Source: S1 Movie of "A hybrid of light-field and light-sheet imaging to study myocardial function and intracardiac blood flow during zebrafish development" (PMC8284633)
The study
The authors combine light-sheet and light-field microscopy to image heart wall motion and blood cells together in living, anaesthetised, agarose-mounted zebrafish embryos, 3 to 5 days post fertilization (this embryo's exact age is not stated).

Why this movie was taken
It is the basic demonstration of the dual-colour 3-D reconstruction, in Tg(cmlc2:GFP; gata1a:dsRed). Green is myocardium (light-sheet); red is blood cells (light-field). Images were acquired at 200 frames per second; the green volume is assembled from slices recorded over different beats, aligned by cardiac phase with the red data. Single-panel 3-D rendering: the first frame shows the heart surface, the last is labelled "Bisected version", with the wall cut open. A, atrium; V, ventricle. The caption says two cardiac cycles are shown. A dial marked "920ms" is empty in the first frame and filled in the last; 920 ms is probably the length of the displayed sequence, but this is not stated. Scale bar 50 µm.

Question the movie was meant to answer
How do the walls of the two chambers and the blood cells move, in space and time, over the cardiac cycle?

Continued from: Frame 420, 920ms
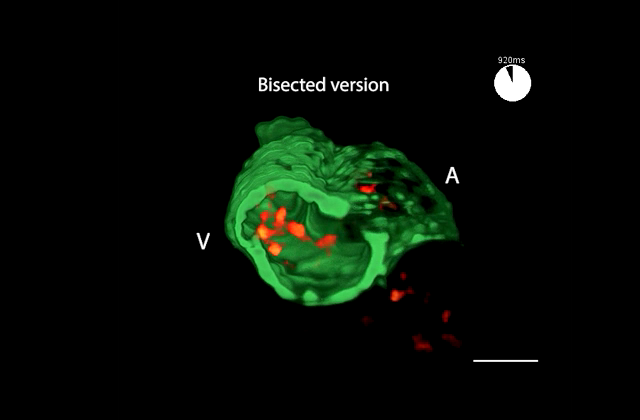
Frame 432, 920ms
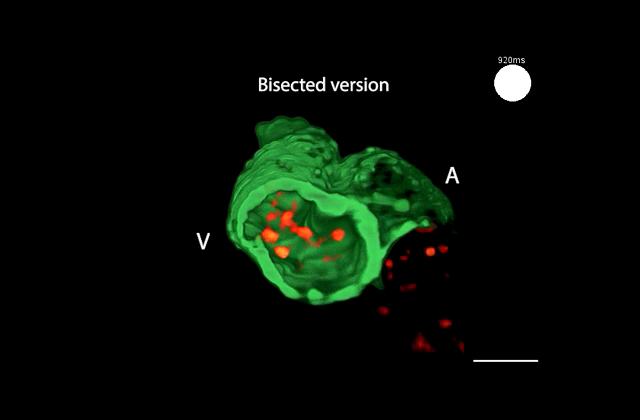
The atrium finishes its last stroke and the ventricle reaches end-diastole, over roughly 50 ms if the dial spans 920 ms. A few more blood cells enter behind the stream but stop mid-lumen, confirming that the driving pressure has faded. The older cells then drift about 6 µm back toward the atrium, only partly because the wall itself shifts that way, so the inflow probably no longer pins them to the free wall.

Strands extend from the outflow-side lip of the canal, meet the opposite lip and thicken into continuous muscle, while the apical breaks remain open. Canal closure therefore again precedes strong ventricular systole. No cell visibly returns through it, although the valve is unlabelled. One atrial cell still shows after the lips meet, so the atrium probably keeps a little blood, and its later disappearance may be concealment.

Blood cells outside the inlet again scatter abruptly, some reaching its retracting margin. That timing recurs at late atrial systole, but venous arrival and reflux remain indistinguishable. The full ventricle and closed canal complete the second beat.

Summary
The embryonic heart works as two pumps in series, with one filling while the other ejects. Each beat lasts about 450-460 ms (roughly 130 per minute), taking the dial as 920 ms, which fits the 183 or so distinct pictures per sequence at 200 per second. The second half replays the same two beats with the wall cut open: blood cells outside the heart match moment by moment, but differ between the two beats. What appears to be the same heart is labelled 3 dpf in a companion movie (S4).

From near end-diastole, the ventricle contracts for roughly 200-230 ms. Its muscle thickens inward, its cut lumen shrinks to about half, and blood cells move toward the outflow, leaving some behind. Meanwhile the atrial wall thins and the chamber loads with venous blood. The ventricle then relaxes with the canal muscle shut, regaining about a third of the lost cross-section, while some blood returns from the outflow side. The canal opens at about 305-345 ms. Atrial contraction, apparently starting at the inlet, drives a dense stream of cells through it (about 345-410 ms) as the ventricle widens fastest. The canal muscle closes near 460 ms, and the sequence repeats. Wall slices come from different beats, so similarity between wall cycles is not independent proof of regularity.

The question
Largely answered for the walls, partly for the blood. The movie clearly shows the chambers moving in alternation and blood shifting with them. The surface views show the outer wall motion but hide the ventricular blood. The bisected views show more: at a dial of about 0.37 the canal is wide open, the atrium full and its cells poised to enter; at about 0.70 the canal muscle is nearly shut, the ventricular wall thick, and few cells remain inside; at the full dial the ventricle is full and the atrium nearly empty. Inflow is well supported by cells in the canal. Ejection is inferred from cells fading at the outflow recess. Brief reversal at the outflow in early relaxation is well supported, in both beats. Reflux through the canal or venous inlet, valve motion and most individual paths remain unresolved.

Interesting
1. In both beats cells re-enter from the outflow side at about 1 mm/s as the ventricle relaxes, the phase and place marked as flow reversal in S4. The outlet probably seals late, as reported late in systole in older medaka larvae (PMC11346936). I am fairly sure of the reversal, less of the cause. Test: image the outflow valve with an endocardial reporter, and compare returned volume across ages.

2. The canal muscle narrows before strong ventricular systole in both beats and could act as a sphincter assisting the immature valve. I am moderately sure of the order but not of the cause, because motion through the cutting plane could mimic it. Test: image the canal in full 3-D with a calcium sensor.

3. The ventricle's atrial-facing lip moves about 9 µm toward the atrium during filling, so the canal may slide over atrial blood like a piston. Confidence is low to moderate. Test: track cardiomyocyte nuclei and compare swept volume with inflow.

4. Inflow at about 2-3 mm/s packs older blood against the free wall, and in the second beat ejection moves blood near that wall first. The uneven flow could give that wall distinctive shear and influence trabeculation; the consequence is a guess. Test: alter flow or viscosity and examine a *klf2a* reporter and the trabeculae.

